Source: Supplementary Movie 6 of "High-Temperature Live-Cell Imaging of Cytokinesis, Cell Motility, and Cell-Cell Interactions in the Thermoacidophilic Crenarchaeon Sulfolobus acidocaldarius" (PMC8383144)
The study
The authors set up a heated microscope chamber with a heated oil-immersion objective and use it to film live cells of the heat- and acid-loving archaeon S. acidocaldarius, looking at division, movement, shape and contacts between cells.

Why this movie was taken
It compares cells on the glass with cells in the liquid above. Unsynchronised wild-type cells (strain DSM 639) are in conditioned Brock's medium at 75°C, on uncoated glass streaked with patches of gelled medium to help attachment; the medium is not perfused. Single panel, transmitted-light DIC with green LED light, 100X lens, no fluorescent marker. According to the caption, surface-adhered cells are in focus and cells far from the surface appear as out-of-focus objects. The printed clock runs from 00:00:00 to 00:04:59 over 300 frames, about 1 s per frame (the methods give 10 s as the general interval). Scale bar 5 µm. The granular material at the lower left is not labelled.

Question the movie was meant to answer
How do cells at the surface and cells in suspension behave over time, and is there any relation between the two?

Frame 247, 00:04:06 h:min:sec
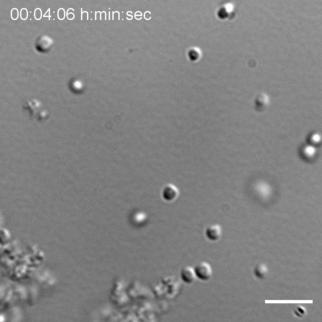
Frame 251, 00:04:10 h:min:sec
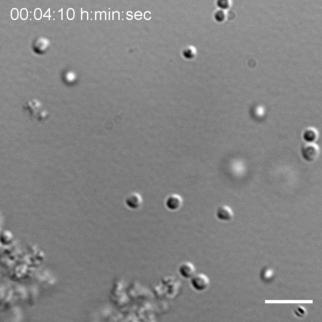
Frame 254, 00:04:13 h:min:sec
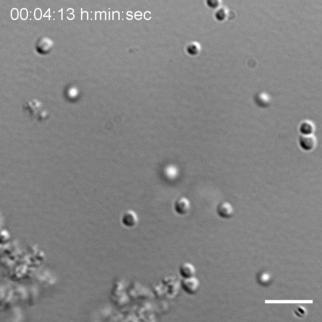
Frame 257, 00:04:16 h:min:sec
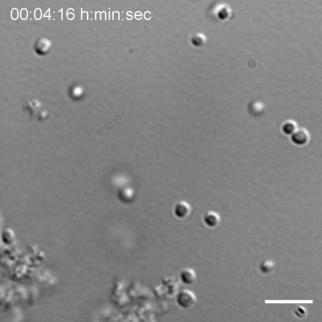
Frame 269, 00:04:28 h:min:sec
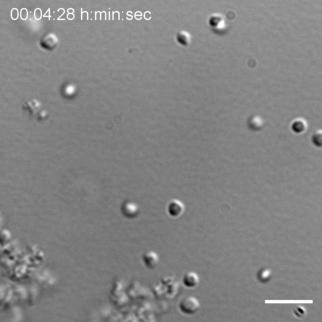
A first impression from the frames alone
The best-anchored cell starts to creep after four minutes, then re-anchors within about 1.5 µm. Seen: the cell stays within about 0.2 µm until 4:06. It then creeps about 1 µm in 4 s in several small steps, in sharp focus, and is about 2.2 µm away by 4:14. By about 4:33 it has come partly back and is still again, roughly 1.5 µm from its first site, and it moves once more after 4:55. Clumps and other cells do not share the motion. The blurred cell drifting leftward was still several micrometres away at onset, so its passage did not start the creep. Its outline also looks taller and more oval at 4:13, as if rotation was freed as well. Known from the work cited in the notes: Aap pili retract at a similar pace and drive twitching. Inference: a long-fixed cell can switch to crawling and refix without leaving the surface. Slack from bond failure remains an alternative.

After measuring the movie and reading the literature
A long-still heat-loving microbe crawls, then stops again
One Sulfolobus cell that had stayed stuck to the glass for four minutes moved about 2.4 micrometres in small steps over about 15 seconds, came partly back, held still for about 20 seconds and then left again, which fits the stop-and-go surface movement that the authors already describe from this movie, although what moved it was not tested.

This concerns one cell in one movie, and what moved it cannot be tested here: there is no pilus label, no mutant, and only one frame per second.

The cell near the centre was tracked by sub-pixel template matching. For 246 seconds it stayed within about 0.2 µm, with a median step of 0.011 µm. At frame 247-248 it let go: 0.40, 0.35, 0.25 and 0.48 µm in successive seconds, reaching 2.46 µm at frame 261. It came back to about 1.6 µm, held nearly still over frames 273-295, and left again from 296. The first reader's positions are right.

Three details need correction. At frames 253-254 the cell was briefly out of focus, so it tilted or rose. The 'taller' outline starts with that moment and shows no rotation. The second departure starts as a neighbour touches or overlaps it.

The first departure was not drift or flow: clumps did not follow and other cells shared no step. No neighbour was within 3.7 µm, and 0 of 9 earlier close approaches had moved it.

Pulled, or loose on a tether? Successive steps point the same way more than chance predicts (0.45; p = 0.002). With the same tracker, 0 of 65 windows from 13 other sharp tracks reach that value, and simple passive tethers reach it in at most 0.2% of simulated runs. Its speed is near the published Aap retraction speed of 0.3 µm/s. This favours active pulling. But the window was picked after the fact, the models omit changing tethers, and neither the neighbours here nor published twitching cells show directed motion, so persistence is not the known mark of twitching. The defocus and partial return keep a tether alive. Loosening before division is less likely: the cell is fairly large, but no furrow appears.

The source paper already says, citing this movie, that adhered cells move independently of suspended ones and often in jumps. None of its six figures, all opened, shows this cell. The 2024 paper, with the same assay, reports a saltatory random walk, tethered and non-motile fractions, and dependence on Aap pili. No isolated cell repeated the sequence in the 3 other movies opened; in this movie 5 other tracks resumed after pauses of only 8-12 s.

What is left is small: one cell can be fixed for four minutes and then move. Whether 'motile' and 'non-motile' tracks are states of one cell is inference. The finding is real but ordinary.

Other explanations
1. Bond failure leaving a tether, with passive motion or elastic recoil, then re-sticking: about 0.28. For: defocus at 253-254, partial return, excursion capped near 2.4 µm, 'constrained or tethered' wild-type cells reported. Against: simple passive simulations (spring or disc-shaped tether, constant noise) reached the observed correlation in 0 to 0.2% of runs (600 each). These did not include a changing tether or serial bond breaks, so the rival is weakened, not excluded.
2. Adhesion loss before division: about 0.07. For: the source paper reports immobile phases and transient adhesion loss just before dividing; this cell is fairly large (4.0 µm² with halo; others' 75th percentile 3.9). Against: no furrow by frame 300, but the movie ends there.
3. Pull or knock by a neighbour: about 0.07 for the first departure. Against: nearest cell >=3.7 µm at onset; 0 of 9 earlier close approaches (16 frames within 2 µm in projection, several with the neighbour out of focus) were followed by movement. An unseen cell-to-cell pilus is not excluded. For the second departure it stays open: of two later approaches, the one at frame 290 had no effect and the one at 295-296 coincided with a 0.9 µm move within 2 s.
4. Convection or stage drift: about 0.03. Clumps static, no common step, and a blurred cell above goes left while this one goes down and right.
Free diffusion is disfavoured by inference: a 1.2 µm sphere in 75°C water should move about 2 µm per second in bulk and about 1 µm near glass.

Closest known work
PMC11178785 (Nat Commun 2024, same group; opened, sections and passages). Same: S. acidocaldarius on glass, DIC, 75°C, 1 frame/s, 5 min; saltatory random walk; 12.4% of wild-type tracks under 2 µm; a tethered sub-population; retraction at 0.3 µm/s; Aap-dependence by mutants. Differs: populations of tracks; no passage found on one cell fixed for minutes, then moving, then re-anchoring. Left as new: that single timed sequence, in one cell.
PMC8383144 (source, opened): qualitative statement of saltatory motion.
PMC11178815 (not opened; abstract): Aap structure and role in twitching.
PMC5385500 (not opened): model of P. aeruginosa pilus motility, lead only.
PMC7372223 (not opened): live imaging of Sulfolobus division, different question.

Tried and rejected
Stage or focus drift as cause: rejected. Common flow: rejected. Start by contact: disfavoured for the first departure, open for the second. Rotation freed: not supported. Tracking method as the source of the persistence: checked, because blob tracking gives false negative correlations (-0.41) on the still cell; repeating with one tracker for all cells kept the difference. Simple passive tethers: simulated, do not match, but models are incomplete. Automatic stop-go search in Videos 3-5: not usable as a count. Division: no furrow seen.

